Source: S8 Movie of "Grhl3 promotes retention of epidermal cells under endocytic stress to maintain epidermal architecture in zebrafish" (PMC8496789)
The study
The authors use morpholinos and mutants to reduce myosin Vb (myoVb, an actin-based motor used in membrane transport) and the transcription factor Grhl3, alone or together, and film the periderm, the outer layer of the two-layered epidermis, in live embryos.

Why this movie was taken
It shows the dorsal head periderm of an embryo injected with both grhl3 and myoVb morpholinos, between 36 and 38 hours post fertilization. Companion movies show control and grhl3 morphants. The line is cldnB:lynEGFP: membrane-bound EGFP (shown in grey) marks cell borders and several intracellular membrane compartments. Single panel, live confocal, maximum intensity projection, cropped in time and area. The red arrow was added by the authors. The printed clock runs from 00:00 to 69:40, apparently min:s, about 76 s per frame over 56 frames; the caption states 90 s per stack, and this mismatch is unexplained. Scale bar 25 µm.

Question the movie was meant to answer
How do the membranes of peridermal cells look and behave over time when both genes are knocked down?

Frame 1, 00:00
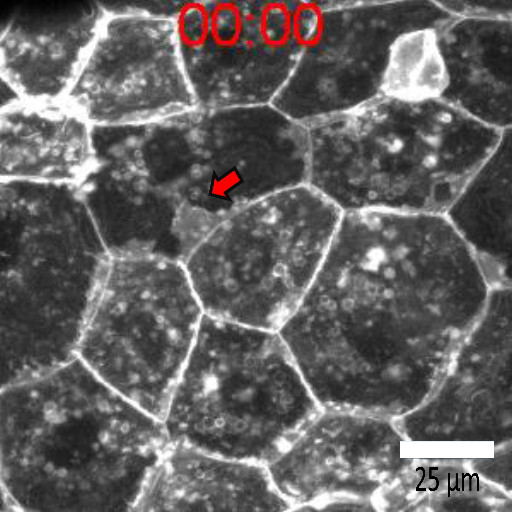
The periderm is a flat epithelial sheet covering the basal epidermal layer and sealing the embryo from the water. Its cells stay joined along narrow junctions while membrane cycles between the surface and endosomes. Myosin Vb moves recycling vesicles along actin towards the surface; in earlier zebrafish work its loss makes early, recycling and late endosomes and lysosomes pile up in peridermal cells, and smooths their basolateral ruffles by 24 hpf (PMC4169241). Grhl3 belongs to a transcription factor family that supports epithelial identity and adhesion, so the double knockdown asks whether cells with impaired trafficking can keep stable, epithelial edges without it.

At the start, the sheet is still continuous: lynEGFP outlines polygonal cells meeting at sharp vertices. Inside, many cells hold bright puncta and ring-like vesicles up to about 3 µm across, consistent with a trafficking backlog, although the marker does not identify the compartments. At the arrow, a thin membrane sheet about 10 µm wide spreads from a border across the territory of the adjoining dark cell. It resembles a lamellipodium, with a smaller flap along a nearby border and another along the dark cell's far border. The projection hides which cell owns each sheet and at what depth it lies, and one frame cannot show whether it is advancing. The small, intensely labelled cell between larger neighbours is probably another cell type, since similar small bright cells persist in the companion control periderm, but shrinkage or extrusion is not excluded.

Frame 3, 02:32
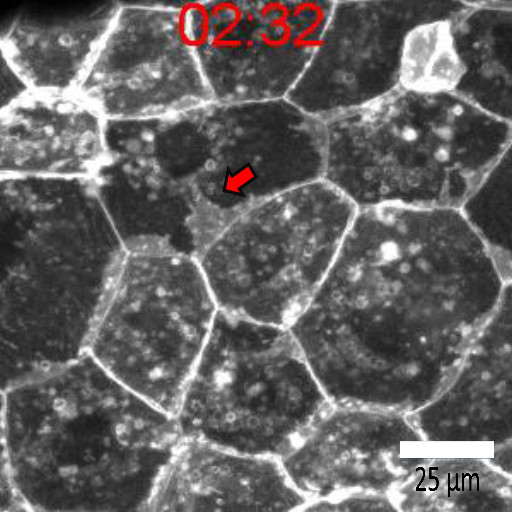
The membrane sheets are being remodelled within two and a half minutes while the junctions hold, so these cells have active edges without losing contact with their neighbours. Once the shared drift of the field is allowed for, the sheet at the arrow has gained little area, but its blunt front has become ragged and drawn out into a narrow point. The nearby flap looks slightly broader. In the neighbouring cell beside the brightly labelled small cell, a membrane loop at one corner has opened into two prongs, and a flap at a vertex of the cell below the arrowed pair now sends out a thin arm.

This pace and shape suit actin-driven protrusion and retraction, although actin is not labelled. Because the bright borders stay straight beneath or above these sheets, the protrusions probably lie at a different level from the junctions, perhaps basally. The vesicle load persists, and the small bright cell has not visibly shrunk, so extrusion gains no support yet.

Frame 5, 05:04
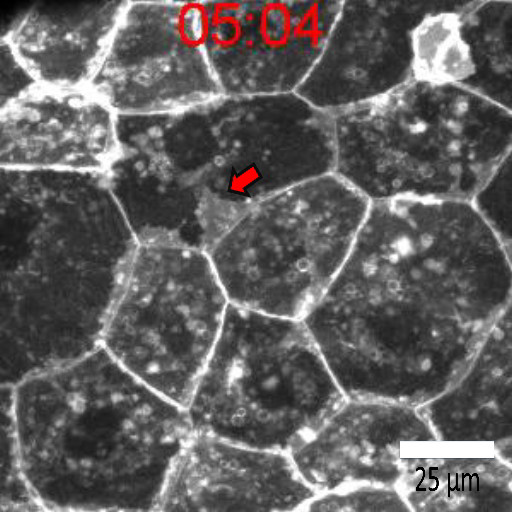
The periderm's protrusions now show a retraction phase, so these cells are extending and withdrawing membrane in place rather than advancing over their neighbours. In the cell below the arrowed pair, the thin arm frays and shortens by 03:48 and has gone by 05:04, leaving a stubby triangular flap at the vertex. A small fringe along the same cell's upper border has also thinned back to the junctional line. By the small bright cell, the two prongs hold for one frame, then reduce to a short stub. The arrowed sheet keeps most of its area, but its narrow point is pulled in.

The protrusions probably fail to gain lasting adhesion, so actin disassembly or contractile pull draws them back; neither is labelled here. The borders and vertices keep their arrangement throughout, so junctional adhesion appears to be holding while the protrusive edges remodel. Vesicles shift positions, but their load does not visibly fall, so the apparent trafficking backlog remains.

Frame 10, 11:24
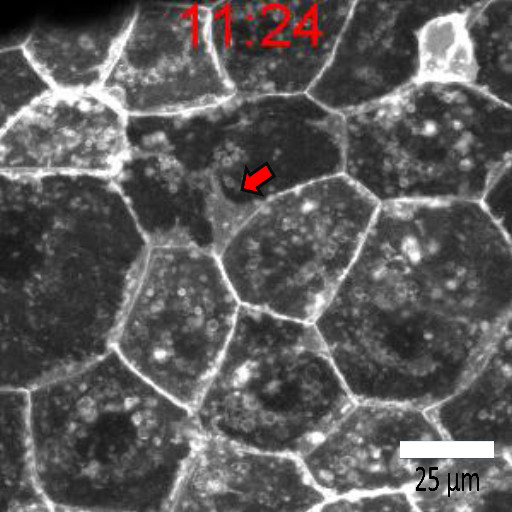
The sheets invading the dark cell now behave differently, so protrusion seems to be controlled locally at each edge. The arrowed sheet pulls in its flanks, and its blunt, ragged front becomes a concave-sided wedge with a slender tip, while its base stays on the same border. The neighbouring flap sprouts single fine, filopodium-like spikes from about 06:20 and carries several by 10:08. On the dark cell's far border, a spike of several micrometres lengthens around 08:52 to 10:08 and then shortens. Probably the arrowed sheet is held at its tip while contraction or actin disassembly draws in its sides, and the others are bundling actin into spikes; neither actin nor adhesion is labelled.

Elsewhere, arms come and go. The stub near the small bright cell is no longer distinct at 11:24, but the vertex flap in the cell below the arrowed pair sends out its short arm again, from 06:20. A short arm also reaches into the dark cell from the corner of the vesicle-rich cell opposite the arrow.

Vesicles regroup, including a cluster of rings beyond the arrowed tip, without obvious clearance. Cell contacts keep their arrangement and the small bright cell keeps its size, so neither junction loss nor extrusion is evident.

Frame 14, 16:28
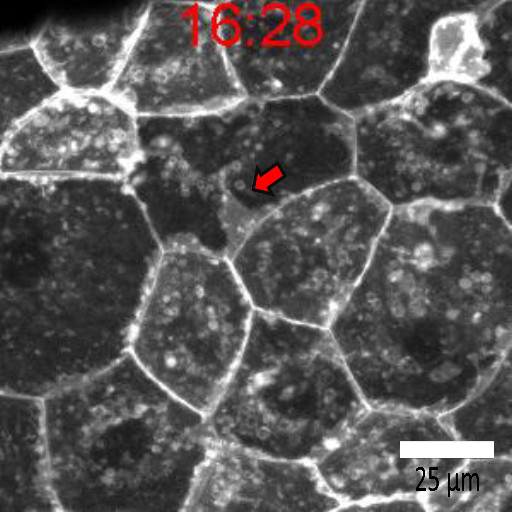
The periderm keeps remodelling its protrusions at different edges, and none of them turns into lasting spreading. The spikes on the flap beside the arrowed sheet are gone by about 15:12 to 16:28, leaving a low, rounded lip. The membrane skirt along the outer side of that flap's own cell collapses onto the border by 13:56. At the dark cell's far border a spike that is long at 15:12 is short again at 16:28, although the sheet it springs from keeps its area. Meanwhile, the prongs in the corner beneath the small bright cell, lost at 11:24, form again and close into a loop, so a protrusion can be rebuilt at the same site. Actin assembly is probably shifting between edges.

The bright looped flap hanging from the large cell's upper border, present since the first minutes, broadens a little. The arrowed wedge persists with its thin tip, which suits the earlier idea of a held tip but does not prove attachment.

Vesicles remain abundant. Rings up to about 4 µm across stand out in the arrowed cell, and one keeps its place through these minutes. An oval profile about 8 µm long becomes distinct in the large cell at 13:56, possibly an enlarged compartment or a basal fold. Junctions again keep their arrangement.

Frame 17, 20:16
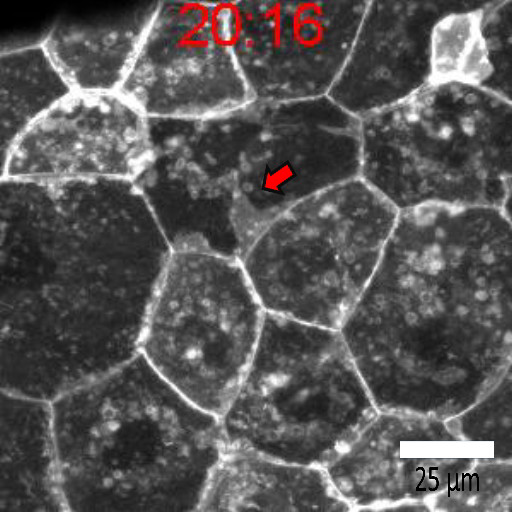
The periderm now lengthens protrusions at an edge that had only been making short spikes. At the dark cell's far border, the small flap has kept its size while spikes came and went. By 19:00 a spike roughly 10 µm long reaches in from it. Faint parallel streaks, first visible at 17:44, also lie across the dark cell in line with that spike, and by 20:16 the spike and the streaks nearly meet. They are probably actin-bundled spikes or folds in a very thin sheet, although a deeper membrane is possible.

Other edges change shape independently. The low lip beside the arrowed wedge gathers into a rounded lobe, the large cell's upper flap contracts into a compact patch, and a narrow membrane skirt widens at the lower end of a border below the arrowed pair. The wedge itself barely changes. Like the lip and the triangular vertex flap below the arrowed cell, it has changed outline without ever leaving its border.

The large cell's oval profile stretches into a fainter crescent around 19:00, which fits a deforming compartment or a fold better than a rigid round vesicle. Vesicle load and junction arrangement show no clear change.

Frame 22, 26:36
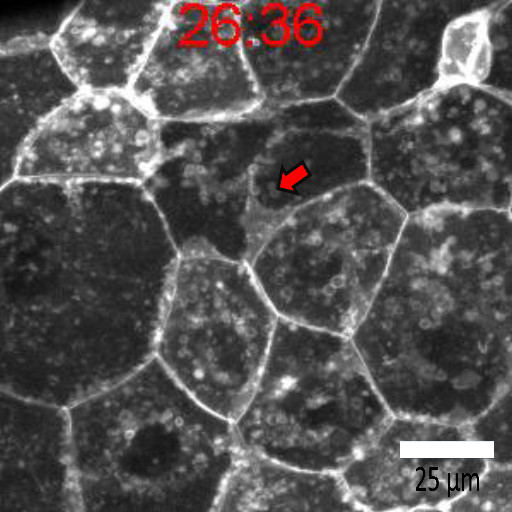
The dark cell now has protrusions from three sides, and the far border's spike goes on extending instead of withdrawing. It joins the faint streaks into one thin strand that already spans about 20 µm by 22:48, curves toward the arrowed wedge by 24:04, and is about 25 µm long at 26:36. This may be an actin-supported process, or the rim or fold of a very thin sheet; a deeper cell's border is also possible in a projection. The wedge carries a thread ending near the strand's curve, which suits a held tip, but contact between the two is not established.

The vesicle-rich cell on the opposite side contributes at two edges. Its corner arm, present since early in the movie, becomes longer and more oblique by 21:32 and persists. A short, ragged tuft also hangs from its lower border into the large, vesicle-poor neighbour.

In the large cell, the crescent becomes a compact oval again, favouring a deformable structure, while a nearby vesicle cluster turns irregular and elongated, perhaps by clustering or tubulation. The small bright cell narrows modestly, which alone is weak evidence for extrusion. Junctions keep their arrangement, and vesicles remain abundant.

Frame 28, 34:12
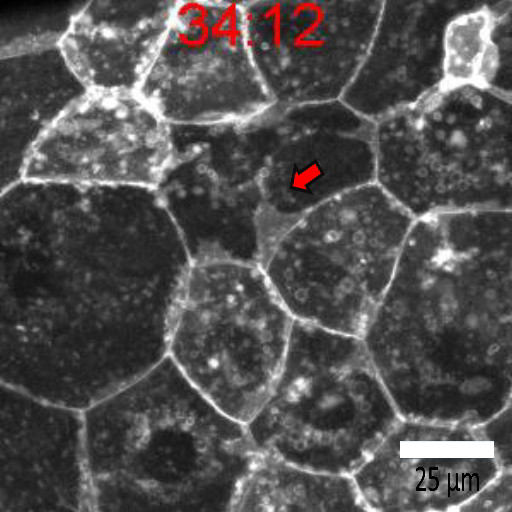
The periderm's edges keep cycling, and two that had flattened become active again, so protrusive activity seems to recur at particular borders. The low flap beside the arrowed wedge grows fine spikes again from about 27:52, most clearly by 32:56, then is a broader, ragged lip at 34:12. A serrated fringe also sharpens along the same cell's border with its large neighbour. At the vertex below the arrowed cell, the old stub broadens into a triangular flap. Actin polymerization may be restarting repeatedly where its regulators persist, though neither is labelled.

In the dark cell, the long strand stays continuous until about 32:56 and then fades in its middle by 34:12, leaving a short triangular flap at the far corner; one faint frame cannot tell withdrawal from a loss of contrast. The wedge stays blunt-based with a fainter tip thread. The tuft below the vesicle-rich cell forms a single spike about 6 to 7 µm long at times, then shortens.

The large cell's irregular vesicle cluster condenses into a bright clump, which may be clustering or fusion. The small bright cell widens again, so its earlier narrowing was shape change rather than progressive extrusion. Junctions keep their arrangement.

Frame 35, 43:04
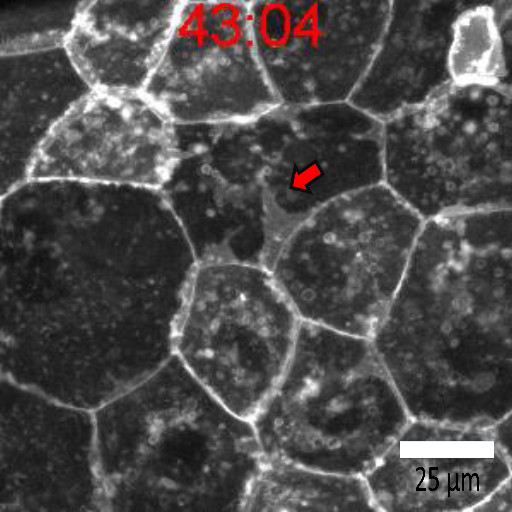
The arrowed wedge redistributes its membrane toward its tip, so it is not simply being pulled back to its base. From about 39:16 its thread thickens, from roughly 2.5 to 4 µm, and by 43:04 the wedge tapers to a long point, while its middle narrows and its total area does not increase. The thread may have acted as a track or anchor for renewed spreading, but neither adhesion nor actin is labelled. The neighbouring ragged lip forms spikes by 40:32, then a single curved finger rises from its edge. The flap at the vertex below the arrowed cell smooths into a concave-sided triangle and persists. Meanwhile the lower membrane skirt beside that cell shrinks onto its border. The strand across the dark cell reappears as a beaded line from 35:28 to about 40:32, then breaks into fragments, with short prongs left at the far corner.

In the large cell, the bright clump loosens from 38:00 into a scattered group of vesicles and rings, so the earlier condensation was probably reversible clustering rather than fusion. Overall vesicle load stays high. Cell contacts keep their arrangement, and the small bright cell elongates without clear extrusion.

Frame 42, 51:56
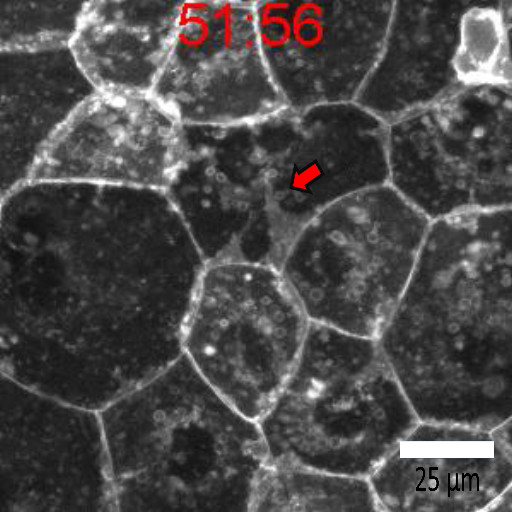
The lip beside the arrowed wedge now grows into a second wedge, so this pointed, concave-sided form is not unique to the arrowed edge. Its curved finger gives way to a broader triangular base, and by 49:24 a fine thread reaches from its apex toward the arrowed wedge. By 51:56 it is a concave-sided flap with a slender tip, and a dark gap remains between the two wedges. This shape suits an actin-supported sheet whose tip is held while its flanks are drawn in, but neither actin nor adhesion is labelled, and contact between the wedges is unproven. The arrowed wedge persists with a narrower body.

Other edges are quieter: the dark cell's far-corner prongs shorten after brief fluctuations, the vesicle-rich cell's corner arm shortens to a faint link, and the vertex flap below the arrowed cell becomes fainter, although the whole field is dimming.

Vesicles and rings rearrange without visible clearance, so the apparent trafficking backlog persists. The small bright cell changes outline but is not expelled; its outer side now meets the edge of the view, so its size can no longer be judged. Junctions keep their arrangement.

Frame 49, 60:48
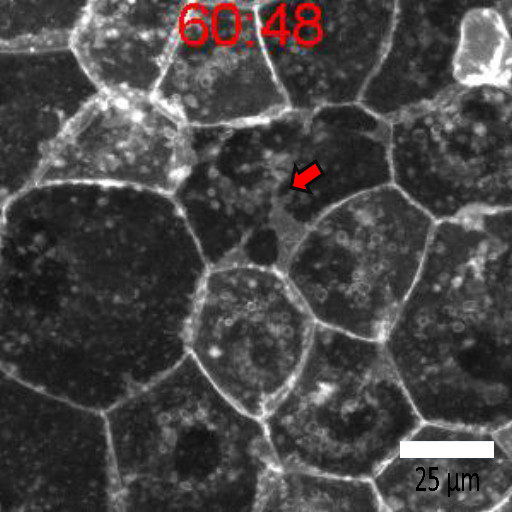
The two wedges in the dark cell's territory now bend toward each other, while the dark gap between them rounds into a nearly enclosed space about 8-10 µm across. The second wedge becomes a slanting arm, and the arrowed wedge keeps a broad body with a narrower neck above. Probably their tips are held while tension draws the free edges into smooth curves; the projection cannot show whether the sheets fuse or merely overlap.

The second-wedge cell also probes on its opposite side, from the border with its large, vesicle-poor neighbour. A fine spike about 5 µm long stands there at 53:12 to 54:28, shortens, and is followed by a fainter one of about 9 µm at 59:32. The spikes therefore form and vanish within a few minutes. The flap below the arrowed pair broadens again by 55:44, then becomes concave-sided and fainter, so its earlier dimming was not a final retraction. A short tongue reappears at the dark cell's far corner, and a small spike projects from the vesicle-rich cell's outer border, again suggesting locally recurring protrusion.

Vesicles beyond the arrowed tip gather into a bright clump by 54:28, then loosen, favouring reversible clustering. Vesicle load stays high, junctions keep their arrangement, and the visible part of the small bright cell stays in place.

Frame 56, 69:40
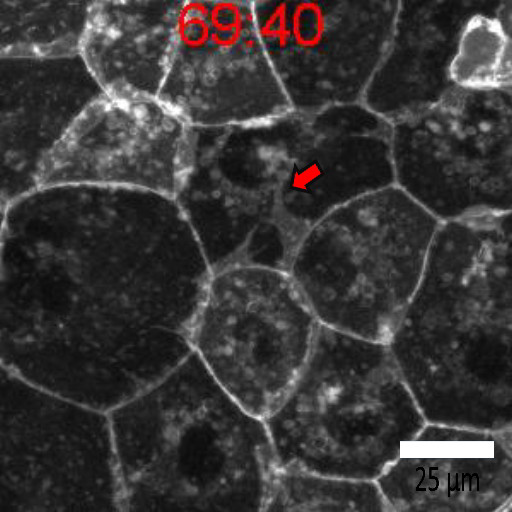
The periderm ends the movie still cycling its protrusions, with no sign of settling into quiet edges or spreading over its neighbours. The two wedges have lasted, but the second straightens and points past the arrowed one. The dark gap between them remains, crossed by a faint strand, so they have approached without clearly fusing.

The border between the second-wedge cell and its large, vesicle-poor neighbour spikes again. A fine process about 8 µm long stands there at 65:52, is absent at 67:08, and is followed by curved spikes of about 9 µm by 69:40, probably thin actin-supported processes or folds of a sheet. Repeated appearance and loss at one place points to rapid turnover at a favoured site. At the dark cell's far corner, the tongue splits into prongs and then becomes a thin arched line, again reusing that edge.

Vesicles regroup beyond the arrowed tip without clearance. The small bright cell remains in place, and the junctions persist. Over some 70 minutes, these double-knockdown cells thus combine restless, lamellipodium-like edges with lasting contacts. This suggests partial loss of epithelial restraint rather than cell dispersal in this field; this movie alone cannot say which gene is responsible.

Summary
The periderm is a sealing sheet that must hold its junctions while recycling membrane to the cell surface. With grhl3 and myosin Vb both knocked down, these cells kept their contacts but did not keep quiet edges. lynEGFP shows a thin, lamellipodium-like sheet at the arrow from 00:00. Its sides drew in to form a wedge by 11:24, its tip thread thickened around 39:16-43:04 while its body narrowed, and it was still there at 69:40. A neighbouring lip cycled through spikes, lobes and a finger, becoming a second wedge by 51:56. The dark cell's far border made short spikes from the first minutes, then joined a long strand that spanned the cell by 22:48 and broke up after about 40:32. Fine spikes at the second-wedge cell's opposite border appeared and vanished from 53:12 to the end. This rhythm suits local cycles of actin assembly and withdrawal, though actin is unlabelled. Vesicles and rings moved and clustered without obvious clearance. No followed cell exchanged neighbours, dispersed or was seen to be expelled.

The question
The movie answers this partly. It shows clearly that double-morphant cells have dynamic, sheet-like and spiky membrane protrusions, abundant vesicles and persistent junctions. The arrowed edge at 00:00, 11:24, 43:04 and 69:40 shows remodelling without lasting advance; 26:36 shows the long strand and 69:40 the spikes. Epithelial contact and migratory-looking edges therefore coexist, consistent with partial loss of epithelial character. The companion movies help, with one field each. Control borders are nearly clean with small puncta, and grhl3 morphants show low, moving basolateral skirts without large rings. Myosin Vb loss alone was earlier found to fill cells with endosomes and to reduce basolateral ruffles at 24 hpf (PMC4169241). Loss of Grhl3 is therefore the likelier source of the protrusions and loss of myosin Vb of the vesicles, but whether the combination enlarges the sheets needs counts across embryos. Another double-morphant field shows rounding cells extruded in a cascade within about 35 minutes, so the stable contacts here are not the only outcome. The movie does not establish a full mesenchymal transition. Projection hides which cell owns each sheet and its depth, and the clock mismatch makes rates uncertain.

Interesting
1. Protrusions recur at particular borders and several enter one dark cell. Local actin regulators or weak resistance from that cell could explain this. Recurrence is well supported; preference is uncertain, because faint sheets show best over dark cells. Mosaic labelling of membrane and actin, with Rac or Arp2/3 inhibition, would test it.

2. Some borders become more curved. The vesicle-rich cell's border with its large neighbour is nearly straight when fully in view at 24:04 but bows by almost 4 µm at 69:40; the second-wedge cell's upper border also arches, by about 2.5 µm. Changed junctional tension or cell pressure could do this. I am fairly sure of the change, not the cause, because the field also drifts by about 25 µm and may tilt. Laser ablation and a myosin II reporter would test it, with 3D views to exclude tilt.

3. Vesicle load differs strongly between neighbours; the large cell bordering the second-wedge cell stays sparse in rings. Unequal knockdown, cell state or thickness may contribute. The difference is clear, its cause unknown. Rab11 and lysosome markers, a morpholino tracer and mutants would help.

